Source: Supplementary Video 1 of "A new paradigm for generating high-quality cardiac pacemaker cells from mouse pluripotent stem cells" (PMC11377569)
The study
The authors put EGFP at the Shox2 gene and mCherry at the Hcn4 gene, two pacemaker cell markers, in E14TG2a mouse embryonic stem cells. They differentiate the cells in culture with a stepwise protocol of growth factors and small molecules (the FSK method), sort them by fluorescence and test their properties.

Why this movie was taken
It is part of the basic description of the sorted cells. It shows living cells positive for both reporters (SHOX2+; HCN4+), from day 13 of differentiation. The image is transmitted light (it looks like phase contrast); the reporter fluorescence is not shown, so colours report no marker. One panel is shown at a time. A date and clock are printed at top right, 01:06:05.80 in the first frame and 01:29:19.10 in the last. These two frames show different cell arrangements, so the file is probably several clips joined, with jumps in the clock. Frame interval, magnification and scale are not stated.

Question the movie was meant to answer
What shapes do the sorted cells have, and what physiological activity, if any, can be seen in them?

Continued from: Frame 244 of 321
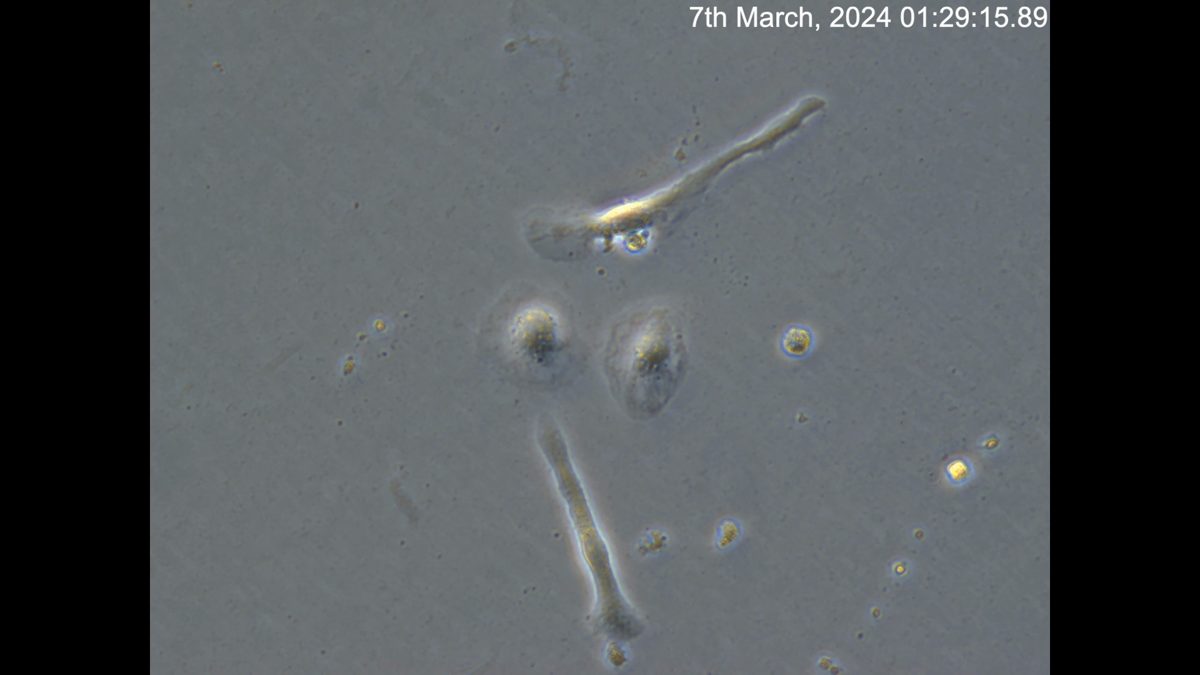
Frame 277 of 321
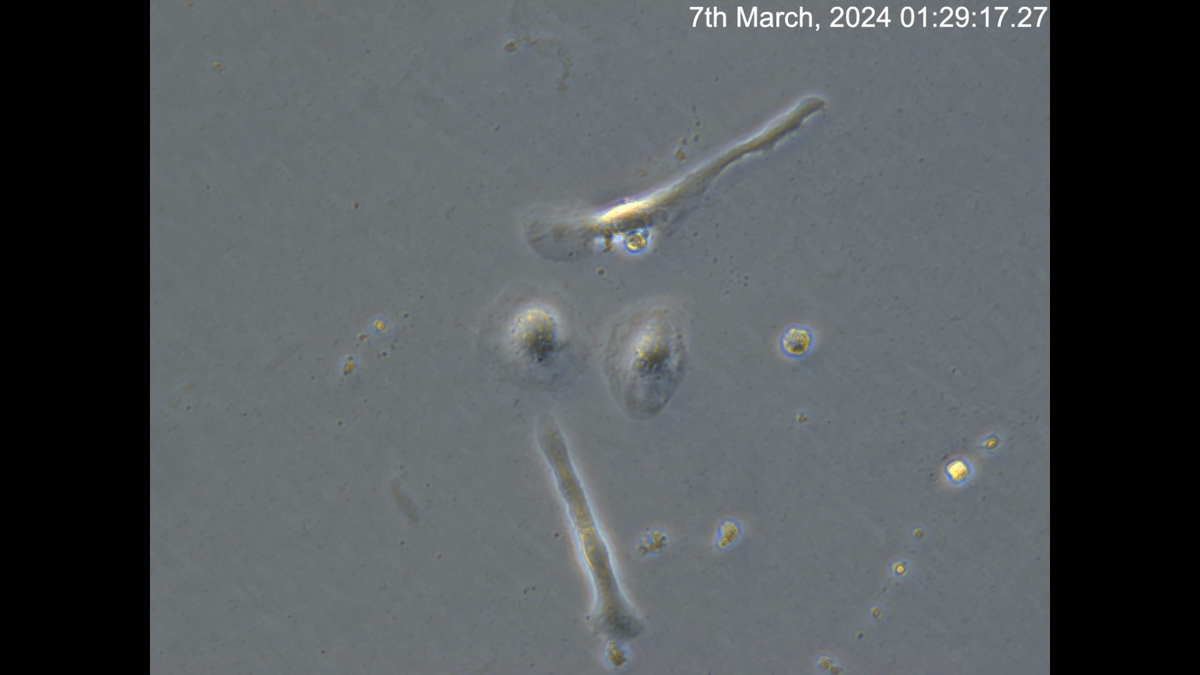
The rod and the process-bearing cell continue to beat for another 1.4 s. The rod twitches at about 16.05, 16.7 and 17.15 s, and each time it widens and then recovers in the same pattern. The other elongated cell twitches at about 16.05, 16.4 and 16.95 s. In the last and strongest of these its body bows sideways while the long process slides toward the body, with the tip staying fixed, and all of it relaxes within about 0.15 s. A cell pulling on a well-anchored end would move in this way.

The first beat of the two cells coincides and the others do not, which fits independent rhythms passing in and out of step and not electrical coupling. The process-bearing cell's movements vary in strength. Different calcium release from beat to beat could cause that, but so could the file catching some twitches at their peak and others on the way up or down. The spread cells still show no twitch, although a movement about a third as large as the rod's would have been detectable. Debris near the rod rocks a little in the medium.

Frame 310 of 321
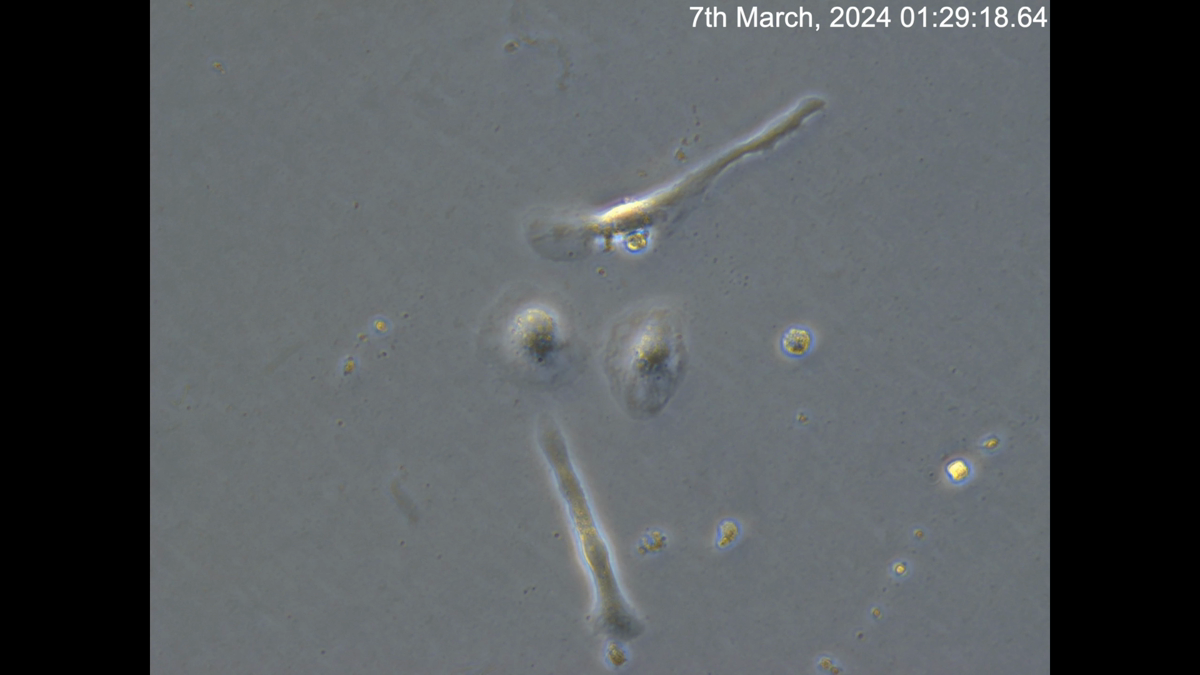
Both elongated cells keep beating through this 1.4 s, and their intervals are uneven. The rod twitches at about 17.6, 17.85 and 18.35 s, so one gap is about 0.25 s and the next about 0.5 s. The process-bearing cell twitches at about 17.4, 17.7, 18.0 and 18.4 s, most strongly at the second and the last, when its body bows and, in the last, the process is drawn toward it. Over the field so far, each cell has averaged a little over two beats per second.

That pace is close to the cycle lengths reported for isolated rabbit nodal cells, but those cells vary by only about 5% from beat to beat (PMC3695077), whereas these gaps vary much more, even allowing for timing errors of perhaps 0.1 s. Immature calcium handling or recovery from dissociation and sorting could make the rhythm less steady, though that is a guess. The two spread cells again keep their granules in place, and the faint tone changes in them are shared by debris.

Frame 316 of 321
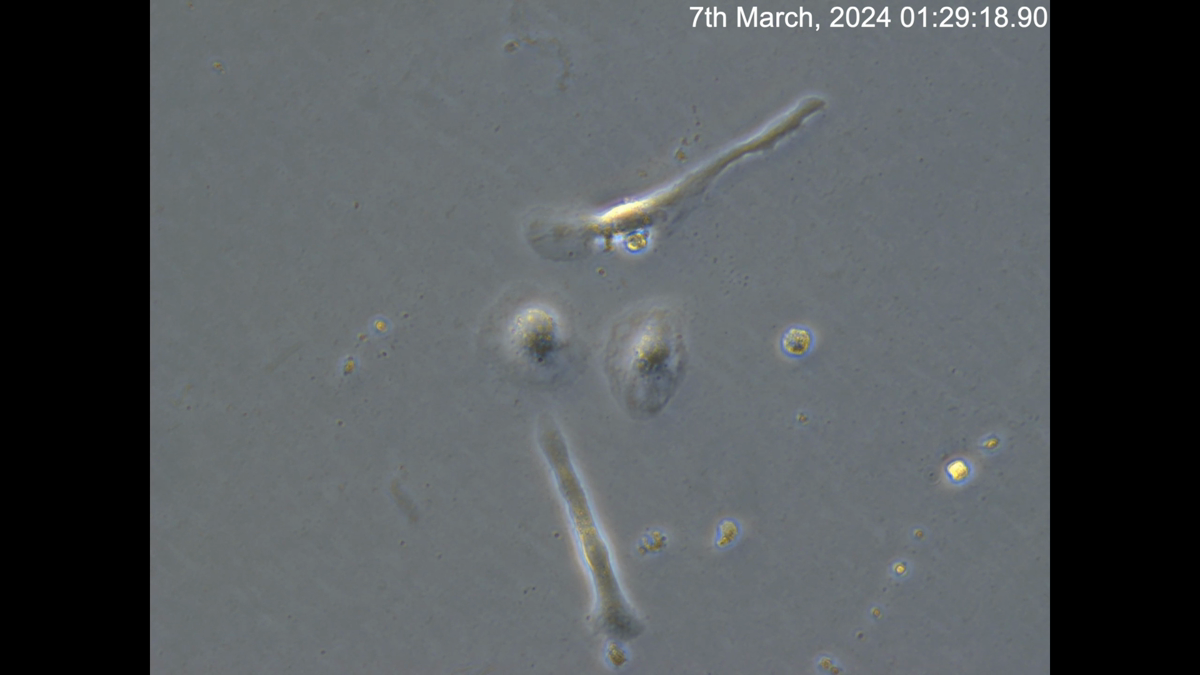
The rod begins another twitch at the end of this 0.26 s stretch. For most of it the rod rests, relaxed after its previous beat; then at about 18.86 s it widens slightly in the same pattern as its earlier beats and is still widened in the last view. About half a second has passed since that previous beat, a gap within this cell's usual range.

The process-bearing cell is finishing its last twitch or resting here: its process and lamella stay in place and its body makes no strong movement. The two spread cells hold their granules still, and the faint shading that changes in them also changes in loose debris. One elongated cell beating while the other rests again fits separate pacemakers. A window this short holds at most one cycle, so the spread cells' quiet here adds little by itself.

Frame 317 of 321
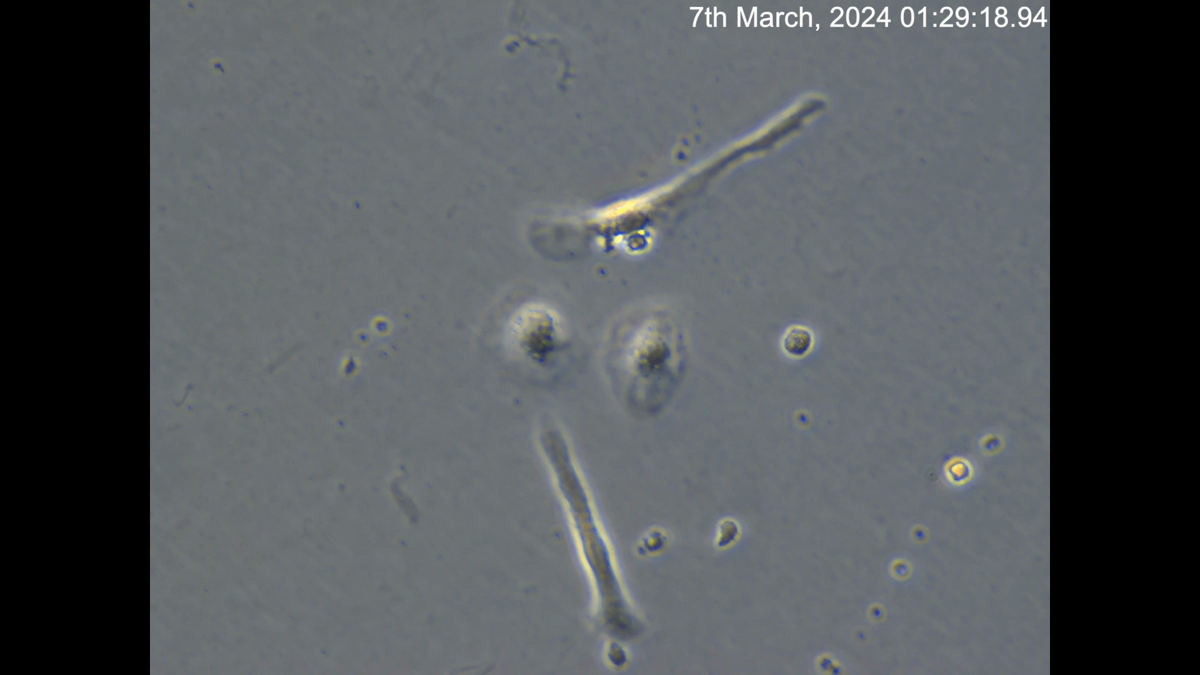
This 0.04 s step cannot show whether the rod's twitch is continuing. The rod's edges, the granular centres of the two spread cells and the bright body of the other elongated cell all change contrast at once, but so do the round bodies and loose debris across the field, so this is almost certainly a shift of focus. A twitch would alter one cell, or a coupled group, and leave debris unchanged.

The rod now looks slimmer inside a broader halo, which could be mistaken for narrowing. However, its twitches widen it, and here both ends and the flared foot stay in place. The other elongated cell likewise keeps its process and lamella, and the spread cells' centres stay within their skirts, which supports steady adhesion. The twitch that the rod had just begun is masked by the shift, so its progress must be judged from views taken in the new focus.

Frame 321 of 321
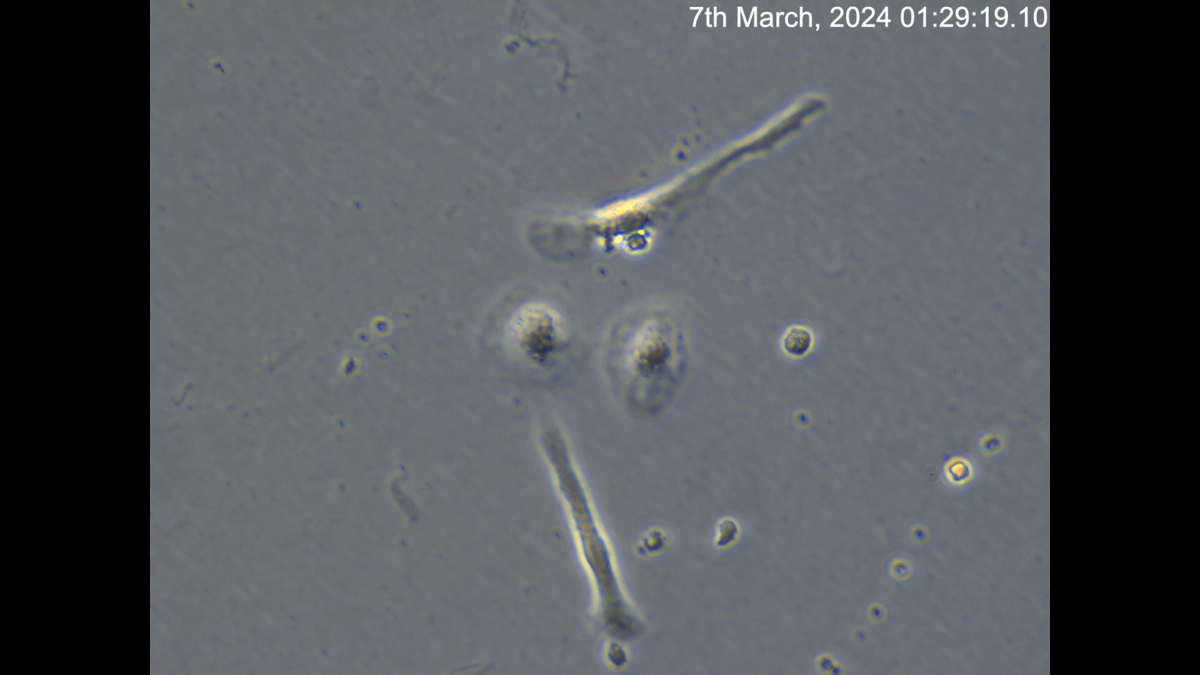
The rod relaxes from its last twitch as the movie ends. In the new focus it first keeps its widened shape, then at about 19.02 s its edges draw back in the reverse of its usual beat pattern while its foot stays fixed, and it remains relaxed to the last view. That twitch lasted roughly 0.15 s in all. The process-bearing cell's body also shifts slightly at the same moment, probably part of a weak beat. Apart from the focus change, the two spread cells stay still.

The movie thus establishes both varied shape and spontaneous beating within one sorted class. Two cells in each field twitch repeatedly, at about two to two and a half beats per second, each mostly out of step with the other. The flatly spread cells and the long cell of the first field show no twitch. Firm adhesion, few myofibrils or no firing could explain the quiet cells. Voltage or calcium recordings, with HCN block, would be needed to separate these and to show what drives the rhythm.

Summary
These mouse stem-cell derivatives were sorted for activity at *Shox2* and *Hcn4*. In native pacemaker cells, SHOX2 restrains the working-muscle programme. HCN current, calcium release and L-type calcium channels drive the membrane to threshold, and the calcium rise can shorten sparse myofibrils. Only such shortening could reveal firing here, as voltage and calcium were not shown.

Several cells do shorten, repeatedly and without any pacing described. In the first field (from 01:06:05.80, about 3.7 s), a compact spindle twitches about nine times and the broad cell of a touching pair seven or eight times. A necked cell contracts once, at about 01:06:07.9, and the long cell beside the broad one shows no twitch. After a title card, the second field (about 01:29:14.5 to 01:29:19.10) holds different cells. A slender rod and a long process-bearing cell each twitch about ten times, while two flatly spread cells stay still. Each twitch lasts about 0.1 to 0.2 s and moves cell edges or contents by only about 1% of cell length, with some attached ends nearly fixed. A contrast change at frame 317 affected cells and debris alike, so it was almost certainly a focus shift.

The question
The shape answer is clear: the sorted cells include spindle, broad elongated, rod-like, necked or process-bearing and flatly spread forms (frames 62 and 211). Shape does not prove pacemaker identity.

The activity answer is that some of these cells beat spontaneously, at about 2 to 2.6 beats per second. Clear twitches are at frames 70, 81, 94, 105, 124 and 134 in the spindle, 73, 89, 99 and 137 in the broad cell, 227, 263, 274, 285 and 303 in the rod, and 269, 287 and 306 in the process-bearing cell. The movement returns to the starting shape, repeats in the same pattern and is absent from debris. Cells in the same field are mostly out of step, so they are probably pacing themselves independently. Rhythms are uneven, with gaps from about 0.2 to 0.6 s, although the file's sampling blurs each gap by perhaps 0.1 s. The movie does not show whether HCN current sets the pace, nor whether the quiet cells are electrically silent.

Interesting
1. Activity differs with shape in these few cells: a spindle, a rod, a broad elongated cell and a process-bearing cell beat repeatedly, but the two almost round, thinly skirted cells show no twitch. This could reflect different maturity or pacemaker subtype, or a wide grip on the dish that hides force. The difference is clear here; its meaning is not. Calcium imaging of each shape, then staining for sarcomeric actinin, SHOX2 and HCN4, would separate silence from hidden firing.

2. In the first field, a long cell with a swollen middle touches the beating broad cell but does not visibly follow it. It may be uncoupled, or may fire without enough myofibrils to move. Contact is likely; both explanations are guesses. Paired recording, dye transfer or connexin-45 staining would test them.

3. The spindle's gaps between beats vary far more than the roughly 5% reported for isolated rabbit nodal cells (PMC3695077), while the broad cell is steadier. Unstable calcium release or a weak membrane clock could explain this, as could recovery from sorting. Longer recordings at a known temperature and higher frame rate, with ivabradine or ryanodine, would test which clock is unsteady.

